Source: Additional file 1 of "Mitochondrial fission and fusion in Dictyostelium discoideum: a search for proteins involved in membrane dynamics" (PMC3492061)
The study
The authors film mitochondria in living Dictyostelium discoideum cells, in wild-type and in strains lacking one of four proteins (MidA, CluA, DymA or DymB), and develop a live-cell assay to score how individual mitochondria behave over time.

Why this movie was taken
It appears to be the wild-type (AX4) reference for the mutant movies; the caption says only Dictyostelium mitochondria, and no strain is printed in the frames. Mitochondria are stained with MitoTracker Red CMXRos (red). It is a single panel from a laser scanning confocal microscope, 63X objective, a single plane with a 1.1 µm optical slice, one image every 677.38 ms. The printed clock, apparently minutes:seconds, runs from 00:00 to 00:52. Scale bar 5 µm. The white circle and white box were drawn by the authors to mark regions of interest and are not cell structures. The stain may bleach during imaging.

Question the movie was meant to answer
How do individual mitochondria behave over time in a living cell, and do any of them divide or join, or neither?

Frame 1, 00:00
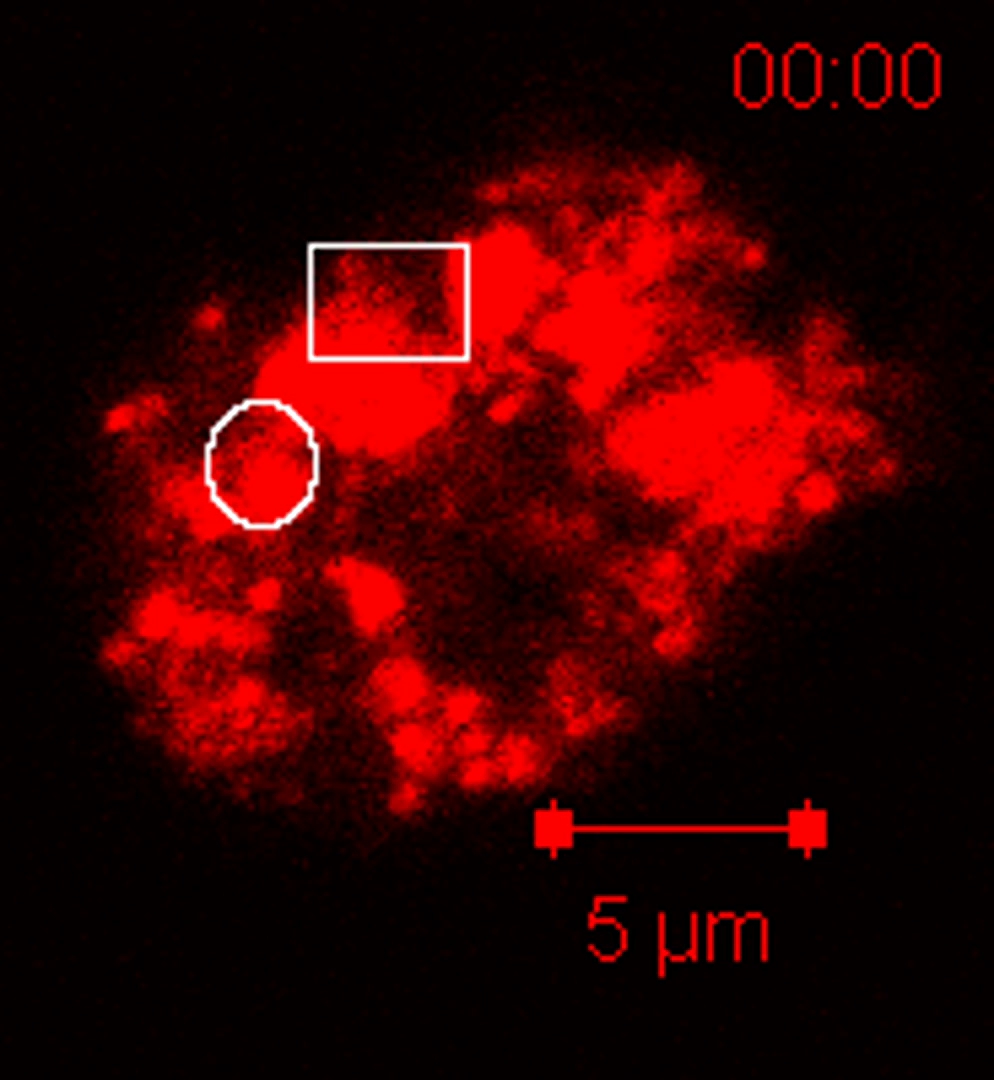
This is a single Dictyostelium amoeba, about 15 µm long, whose mitochondria are stained with MitoTracker Red CMXRos. The dye enters them because respiration keeps the matrix electrically negative, then binds protein thiols, so signal here means mitochondria that were energized when loaded. Dictyostelium mitochondria are known to be mostly short spheres and rods rather than a long network. In other eukaryotes, dynamin-family GTPases divide and join mitochondria, while motors move them along the cytoskeleton. The mutants in this study test what MidA, CluA, DymA and DymB contribute, and this cell probably supplies the normal baseline.

At the start, the mitochondria are widely but unevenly distributed. Separate bodies of roughly 0.5–1 µm lie along the cell's lower margin and periphery, whereas masses several micrometres across fill much of the opposite side. These masses are probably crowded mitochondria rather than single giant ones, because saturated signal within a 1.1 µm slice hides the boundaries between neighbours. The weakly stained interior probably holds the nucleus or vacuoles, which the dye does not identify. The circle and box both enclose mitochondria beside one large mass. One frame cannot show division or joining; that requires following a body until it separates or merges lastingly, rather than just touching or leaving the plane.

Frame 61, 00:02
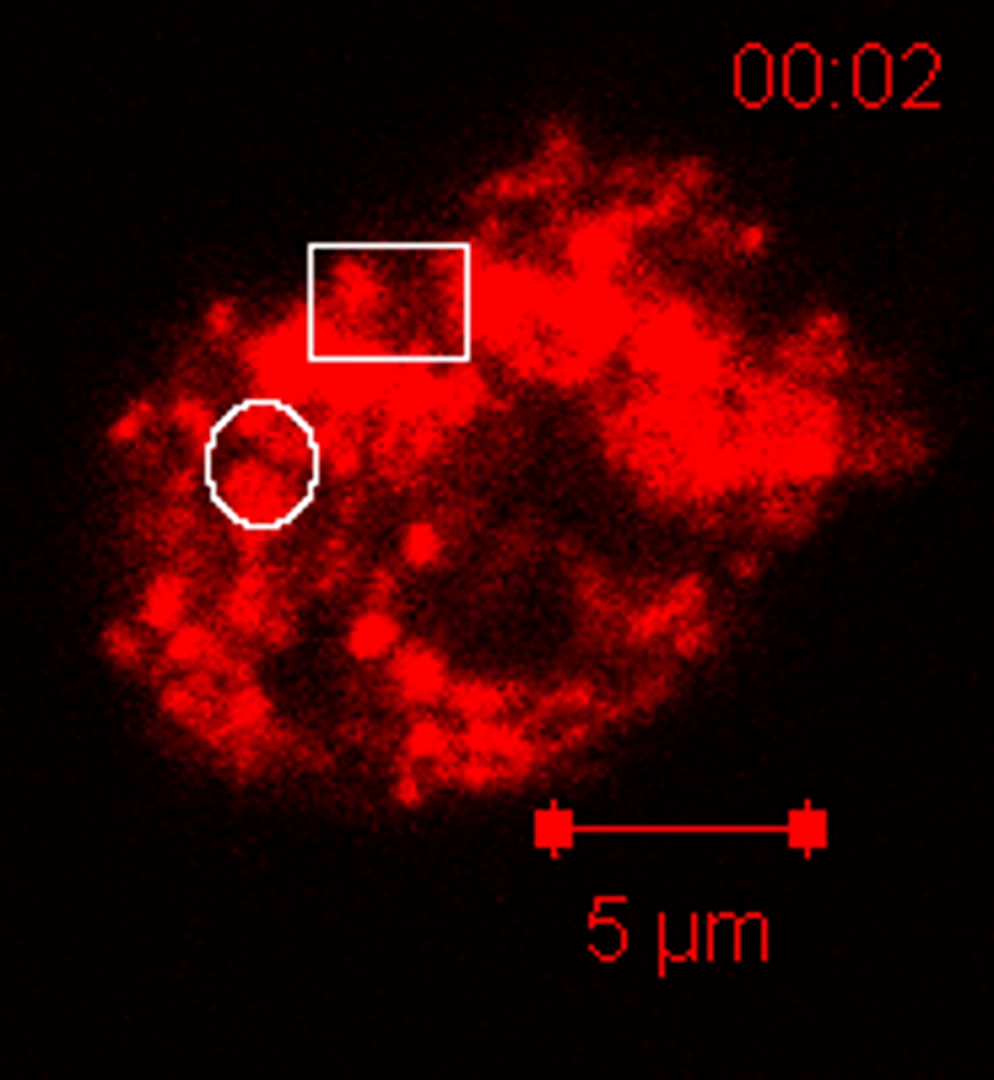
Within about two seconds the mitochondria shift and turn, but none clearly divides or joins. Beside the weakly stained interior, a wedge-shaped mitochondrion becomes round while moving roughly 0.8 µm toward the cell's lower margin, about 0.3–0.4 µm/s. It may be a short rod turning end-on; motors on microtubules could carry it at this speed, but so could cytoplasmic flow as the amoeba changes shape. A second small mitochondrion brightens gradually about 1.5–2 µm away with no visible bridge to the first, so it probably rose into the optical slice rather than budding off.

The crowded mitochondria on the opposite side spread into each other and the gaps between their masses close, which probably reflects packing, since saturated stain hides any membrane between them. Inside the circle, a darker band now separates upper and lower stained regions, and in the box a small body stands out more clearly from the mass. Either could be an early separation, or neighbours shifting apart; only lasting separation would distinguish them.

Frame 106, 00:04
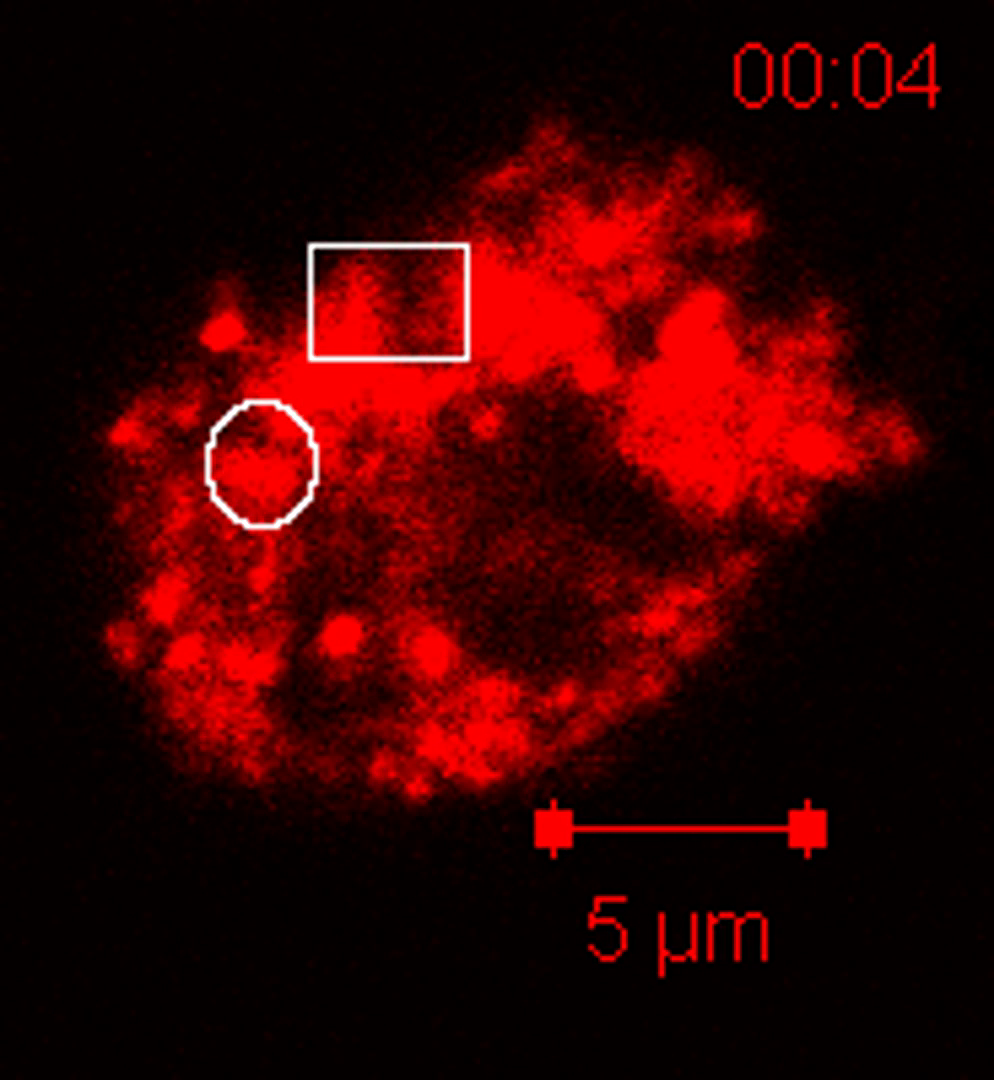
The mitochondria keep jostling individually, with no convincing division or joining yet. The rounded mitochondrion beside the weakly stained interior, nearly touching a neighbour two seconds ago, is now clearly apart from it: their centres go from about 1.1 to 1.8 µm. Since it had approached as a separate body, this looks like brief contact and release, not fission. The pair move in roughly opposite directions while the cell outline barely changes, which favours individual transport or local cytoplasmic stirring over one bulk flow.

The small mitochondrion that had brightened nearby fades out, supporting passage through the thin optical slice. Another brightens at the cell edge above the circle, probably by the same route.

A dark gap opens within the crowded masses, as expected if they are packed separate mitochondria. In the circle, the band blurs, then the upper part dims while the lower body broadens; in the box, the small body blends into the mass beneath. Neither shows lasting separation or proves fusion.

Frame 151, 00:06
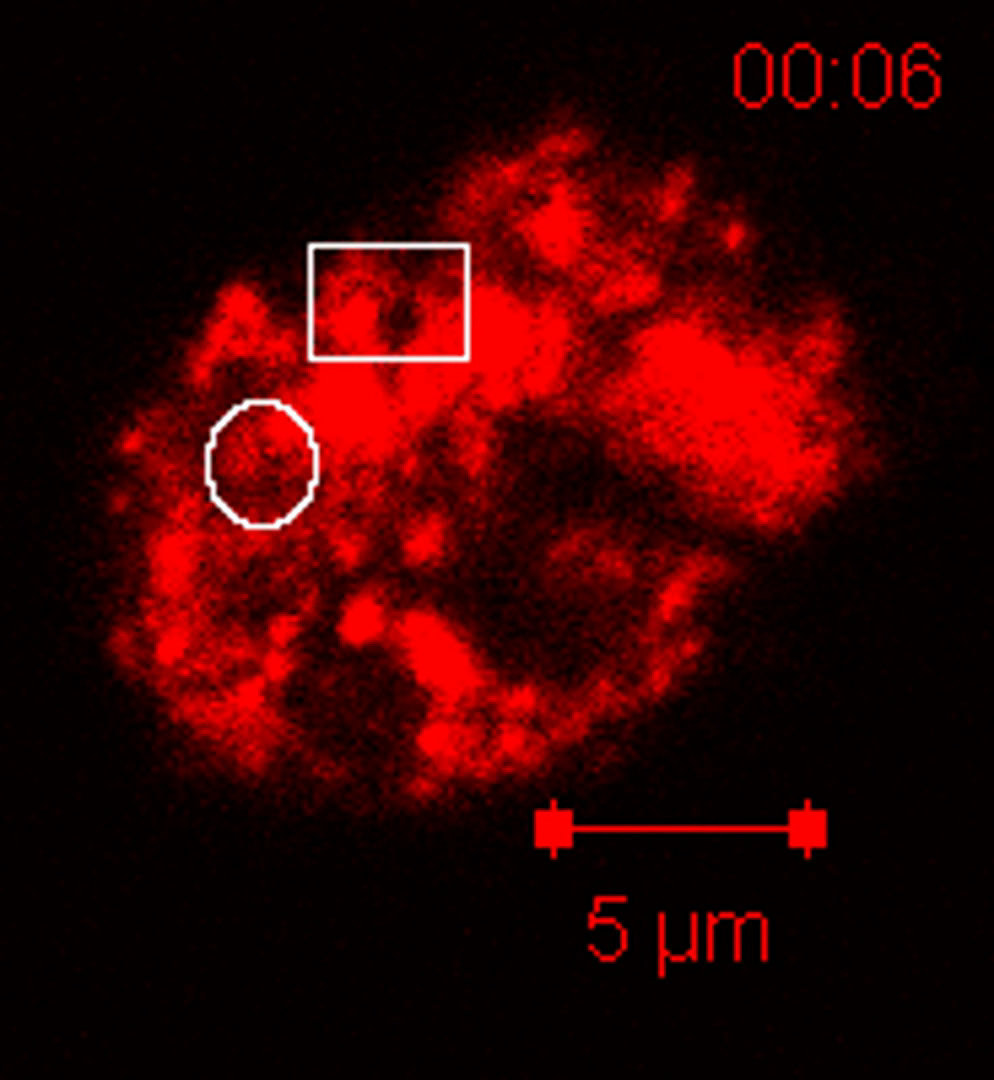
Mitochondria keep rearranging, and one shows why shape alone cannot score fusion. The rounded body farther from the circle becomes a rod about 2 µm long, pointing toward the lower margin. Most of this happens late, so it is probably a rod tilting into the slice or two neighbours aligned end to end; fusion would need them to stay joined. Its former contact partner drifts only about 0.5 µm and stays separate. Just above the rod, another mitochondrion brightens from faint to strong and briefly elongates without splitting, again suggesting entry into the plane.

In the circle, the stained body shifts up toward the large mass and then dims, so it either joined the crowd or left focus. In the box, stained material closes around a small dark gap, with no lasting division.

A rounder unstained area opens below the pair, possibly a vacuole pushing mitochondria aside. Opposite the circle, the tip mitochondrion disappears and the stained edge draws in nearly 1 µm, consistent with a small protrusion retracting.

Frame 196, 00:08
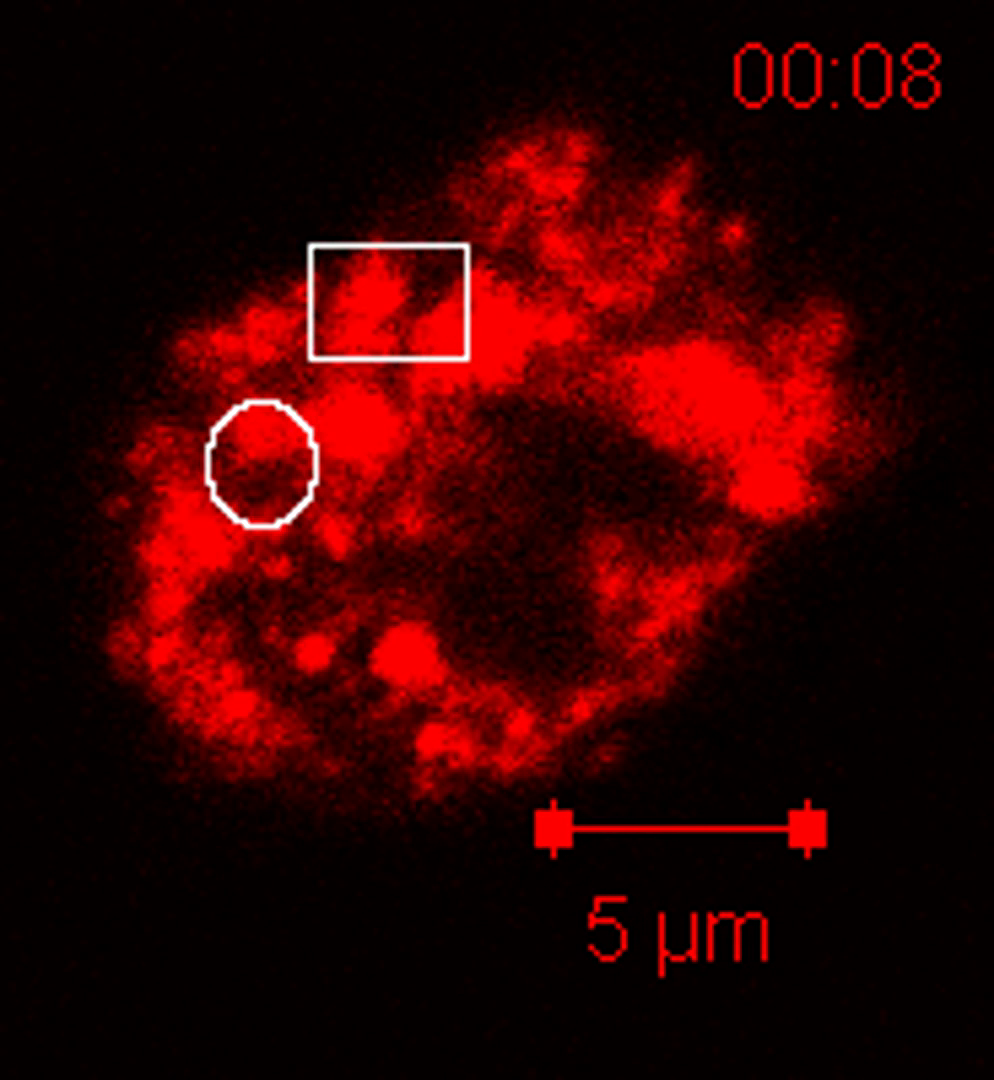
The mitochondria keep touching and letting go, and the rod's behaviour argues against fusion. The rod farther from the circle shortens to a round body about 1.3 µm across within roughly a second and leaves no second fragment, so it probably tilted end-on rather than dividing. Its smaller neighbour nearly touches it partway through, then moves off, about 1.2 µm overall (roughly 0.6 µm/s), while the round body shifts much less. That difference suits individual transport or local stirring, not uniform flow. The small mitochondrion above them fades, again probably leaving the slice.

The crowd beside the markers loosens: a rounded mass near the circle now stands apart from the mass below the box. In the box, the dark gap opens into a cleft between two stained bodies; in the circle, a body reappears beside the large mass. Both are candidate separations, but uncrowding explains them equally well. The round unstained area below the pair loses its outline, so the vacuole suggestion remains unproven.

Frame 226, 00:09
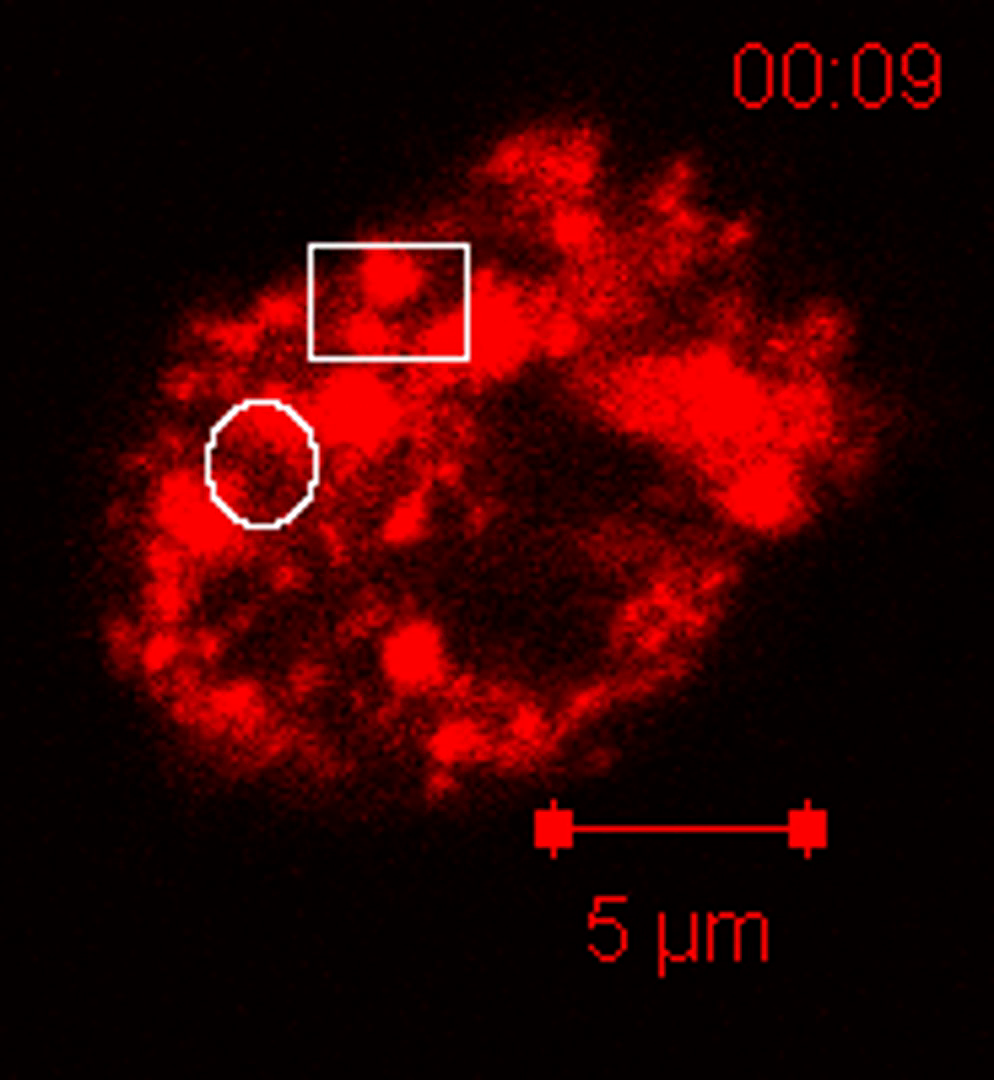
A mitochondrion in the box probably divides here. At 00:08 the stained body on the outer side of the earlier cleft is a single irregular mass, and in the last scan before it splits it narrows to a waist of roughly 0.7 µm between lobes about 1.1 µm wide. One scan later, at 00:09, the waist has become a gap between a round upper mitochondrion about 1 µm across and a smaller, dimmer one beneath it, their centres about 1.2 µm apart with weak signal between. This is a new gap, not the cleft widening. The total stain in that area barely changes, as expected if one organelle becomes two rather than a second one rising into the slice. Only one scan catches the narrowing, and saturation blurs outlines, so two overlapping mitochondria sliding apart remain possible. The pair must stay separate and traceable to count.

In the circle, the stained body shifts upward and abuts the neighbouring mass; contact alone is not fusion. Between the circle and the weakly stained interior, a tapered mitochondrion about 1.2 µm long brightens where there was only faint signal, probably entering the slice. The round body near the lower margin stays put, while its small neighbour largely fades without visibly joining it, probably by leaving focus.

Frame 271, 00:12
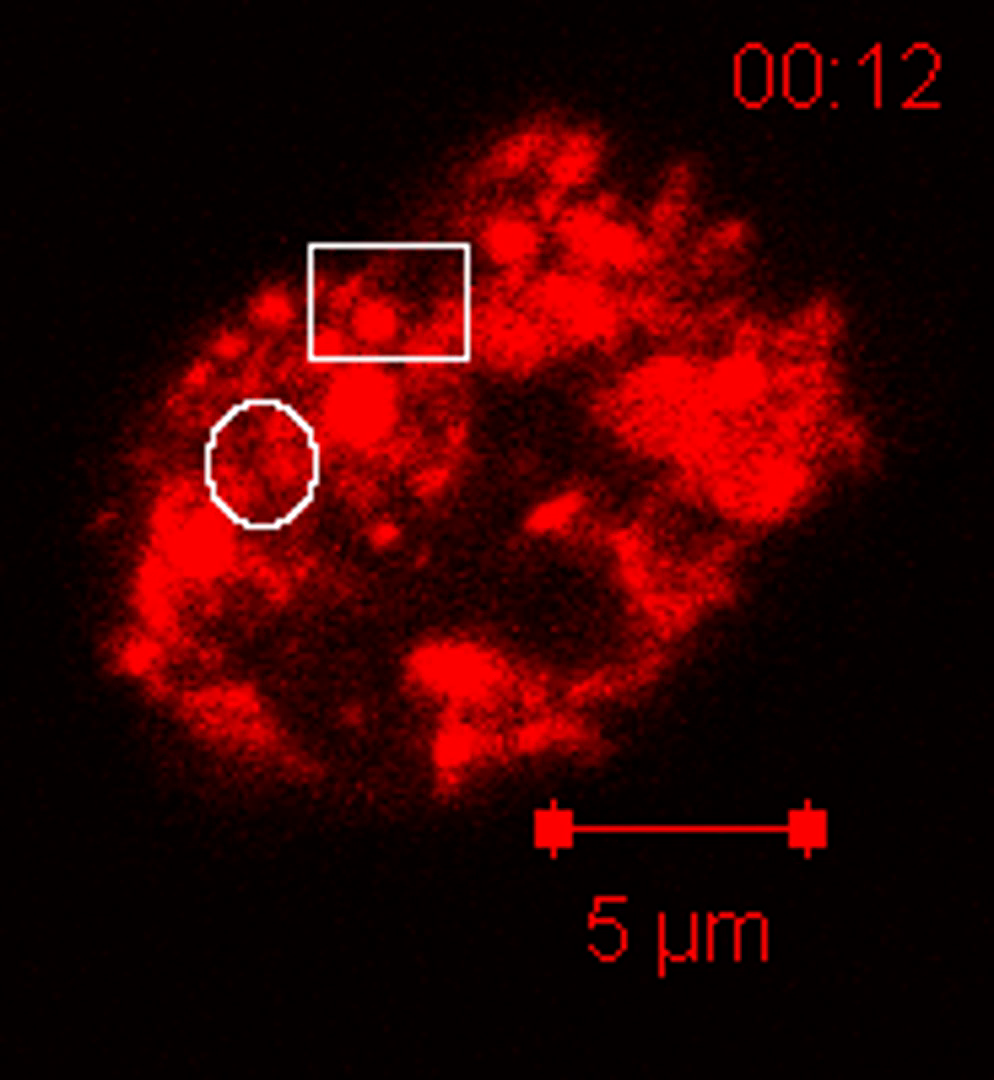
The probable division in the box holds: its two mitochondria stay separate for three scans and do not rejoin. The upper one moves outward, taking the centre distance from about 1.2 to 1.5 to 1.9 µm in roughly 1.4 s, while the lower one stays nearly still and becomes brighter and rounder. In later work from this group, a division is counted when one visible organelle becomes two, and rejected as a drive-by if the pair is back together by the next scan (PMC4801864). This event meets that rule, although a single plane cannot exclude two overlapping neighbours that happened to part. The mover then reaches the edge of the adjacent crowd. The crowd loosens into separate bodies by 00:12, and one lies along its path, but it cannot be securely identified.

The tapered mitochondrion shrinks toward a small dot, probably tilting or leaving the slice. A separate rod about 1.2 µm long appears 3 µm away, too far and too soon to be a plausible daughter. It lies between two weakly stained areas, so the interior is probably not one continuous compartment.

Near the lower margin, the round body shifts nearly 1 µm, elongates and by 00:12 touches marginal mitochondria. This is a possible fusion only if the contact lasts. The circle shows no traceable event.

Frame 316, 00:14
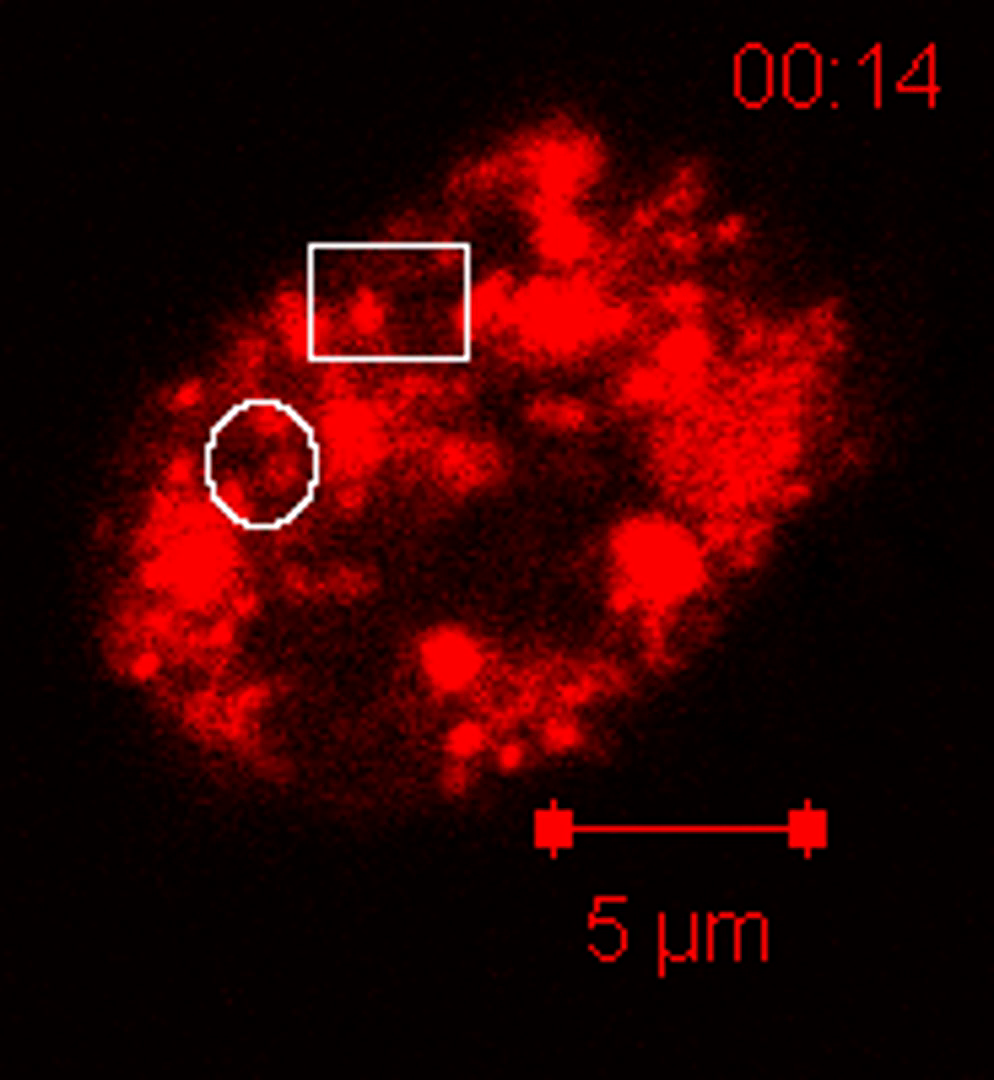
The possible fusion at the lower margin fails the persistence test. The round mitochondrion still touches its neighbours at first, but by 00:14 it is compact, about 1.2 µm across, with a gap to the nearest marginal body (centres about 1.6 µm apart), so this was probably contact and release. The marginal stain also resolves into three small beads. They could be division products, but no parent rod can be traced, so separate mitochondria spreading out is likelier.

A new fusion candidate arises opposite the circle. The interior rod thins to a streak that meets the stained band beside it; in the next scan, a compact body about 2.3 µm long lies there, then rounds to about 1.8 µm. The rod may have fused, tucked alongside another mitochondrion or left the slice.

With the rod gone, the two weakly stained areas run together, weakening my earlier suggestion of separate compartments. In the box, the lower mitochondrion stays nearly still but dims, and its former partner remains unidentifiable.

